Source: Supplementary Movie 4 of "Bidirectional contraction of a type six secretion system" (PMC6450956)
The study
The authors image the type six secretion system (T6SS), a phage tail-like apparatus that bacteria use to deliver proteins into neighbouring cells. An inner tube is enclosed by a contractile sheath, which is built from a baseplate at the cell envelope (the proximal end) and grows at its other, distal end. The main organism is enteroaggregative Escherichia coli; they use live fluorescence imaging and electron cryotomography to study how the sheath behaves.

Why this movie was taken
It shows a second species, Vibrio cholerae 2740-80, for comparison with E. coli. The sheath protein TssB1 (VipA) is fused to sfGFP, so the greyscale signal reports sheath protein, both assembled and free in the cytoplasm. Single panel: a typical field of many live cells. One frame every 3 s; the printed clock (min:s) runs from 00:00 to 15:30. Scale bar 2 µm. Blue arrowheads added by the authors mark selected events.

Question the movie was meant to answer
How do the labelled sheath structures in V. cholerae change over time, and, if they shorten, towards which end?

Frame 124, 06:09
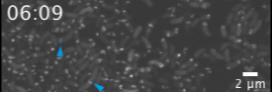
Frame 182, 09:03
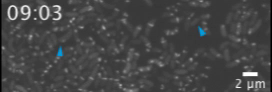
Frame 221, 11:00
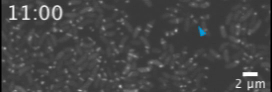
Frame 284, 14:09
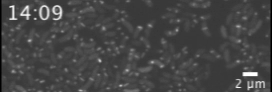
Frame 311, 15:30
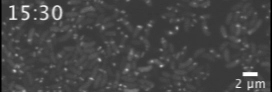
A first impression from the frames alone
Possible exception to baseplate-directed contraction, or a sheath that fails along only half its length. Two notes taken together raise a question neither answered. From 10:15 to 10:42 a focus lengthened away from its neighbour, so its outer tip was probably the growing (distal) end. The joined slanted rod stays through 10:36–12:24. At 12:39 one half draws back to a brighter focus at that half's outer end and is lost by 13:00, while the other half stays as a short rod. If the collapsing half is the one that grew outward, it contracted toward its distal end, unlike the three arrowed sheaths. If it is the older neighbour, this may be an ordinary contraction. A single sheath that broke or contracted over part of its length is a third option. The growth, joining and break-up are seen; which half is which is not resolved, so non-canonical direction is only a possibility.

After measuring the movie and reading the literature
Two neighbouring sheaths, one ordinary contraction
What looks like one bacterial weapon breaking or firing backwards is best read as two separate sheaths lying end to end, of which only the left one fired, back towards the end where it had started to grow.

First the limits. This is one event, neither baseplate nor membrane is labelled, and the test for a cell boundary at the joint came out weak: on lines parallel to the rod the dip is only 0-3 grey levels on one side. None of the three arrowed sheaths gave a usable control.

A T6SS sheath starts at a baseplate on one side of a cell, grows across it, waits, then shortens. In V. cholerae it returns to the side where it began. The first reader saw a slanted rod of two pieces, one of which collapsed outward while the other stayed, and asked whether a sheath had fired the wrong way or failed along half its length.

The description is accurate. The right-hand focus brightens at frame 204 and lengthens outward until about frame 222. The joined rod persists to frame 253. At frame 254 (12:39) the inner half of the left piece loses 14 grey levels and its outer end gains 12, while the right piece changes by less than 2. The left piece shortens and brightens with nearly constant summed signal. Its focus is gone at frame 261. Drift is negligible and field-wide jumps lie elsewhere.

The open question was which half was which. The collapsing half is the left one, not the one that grew outward. It brightened in strict order from its outer end to the joint, from frame 186 to frame 203, with noise ranges of two frames or less. At frame 254 it drew back to that same outer end, about two and a half minutes after spanning its length. So it contracted towards its start. The right piece grew separately and kept its length. A low-percentile projection suggests two cells, but that part is inference.

The same display recognises the alternatives: 1 of 1 E. coli 'opposite' event tested collapses away from its start, and 1 of 1 'split' event tested shortens into two pieces at once. In this movie one more rod in an end-to-end row grows from, and returns to, the same end.

The paper reports canonical contraction as the rule for V. cholerae. Its plot gives 99% canonical, 1% opposite and 0% split of 292 events, although the text says non-canonical events were absent. This pair is not arrowed. Dueling is known in Pseudomonas but was not tested here.

Nothing new remains beyond one unmarked example. I put ordinary contraction of one of two abutting sheaths at about 88%.

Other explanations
(a) Contraction toward the distal end. If the outward-growing piece had collapsed: it did not, it changed by less than 2 levels. If the left sheath had begun at the joint: contradicted by the left-to-right half-rise order, though blur near the joint leaves a little room. Together about 5%.
(b) One sheath breaking or contracting over half its length: two foci with separate growth histories; right piece keeps its length; the tested E. coli split shortens both pieces. Against my dismissal: the cell boundary is weakly resolved. About 5%.
(c) Artefact of compression, drift or focus: the step is local, has opposite sign in adjacent patches, and is not at a field-wide jump. About 2%.

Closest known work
Nearest: PMC6450956 (opened, passages and Supplementary Fig. 2): canonical contraction in V. cholerae; same class, same strain. What is left as new: nothing beyond one unarrowed example.
PMC5511345 (opened, passages): V. cholerae assembly starts at one static point and crosses the cell; same growth logic, different preparation (spheroplasts, photobleaching).
PMC6745524 (opened, passages): V. cholerae sheaths reach the opposite side and may stay extended before contraction; the passages discuss non-canonical events for E. coli.
PMC7545191 (opened, passages): V. cholerae assembly mutants, sheath relocated in a tagA mutant; differs, this strain is not a tagA mutant.
PMC11323562 (opened, passages): Pseudomonas dueling, neighbouring cells assembling toward each other; similar geometry, different species, timing link not tested here.

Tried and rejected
Cannot be run: baseplate position and membrane outline (no label). Came out weak: the dip between the two cells on lines parallel to the rod. Failed controls: my kymograph lines for arrowed sheaths 2 and 3 crossed the arrowhead graphics and are unusable, and arrowed sheath 1 fades too fast after frame 141 to classify with confidence, so 0 of 3 arrowed events serve as controls. Rejected: outward-growing half as the collapsing half; drift or keyframe jump; split. Not tested: tit-for-tat timing between the two sheaths.

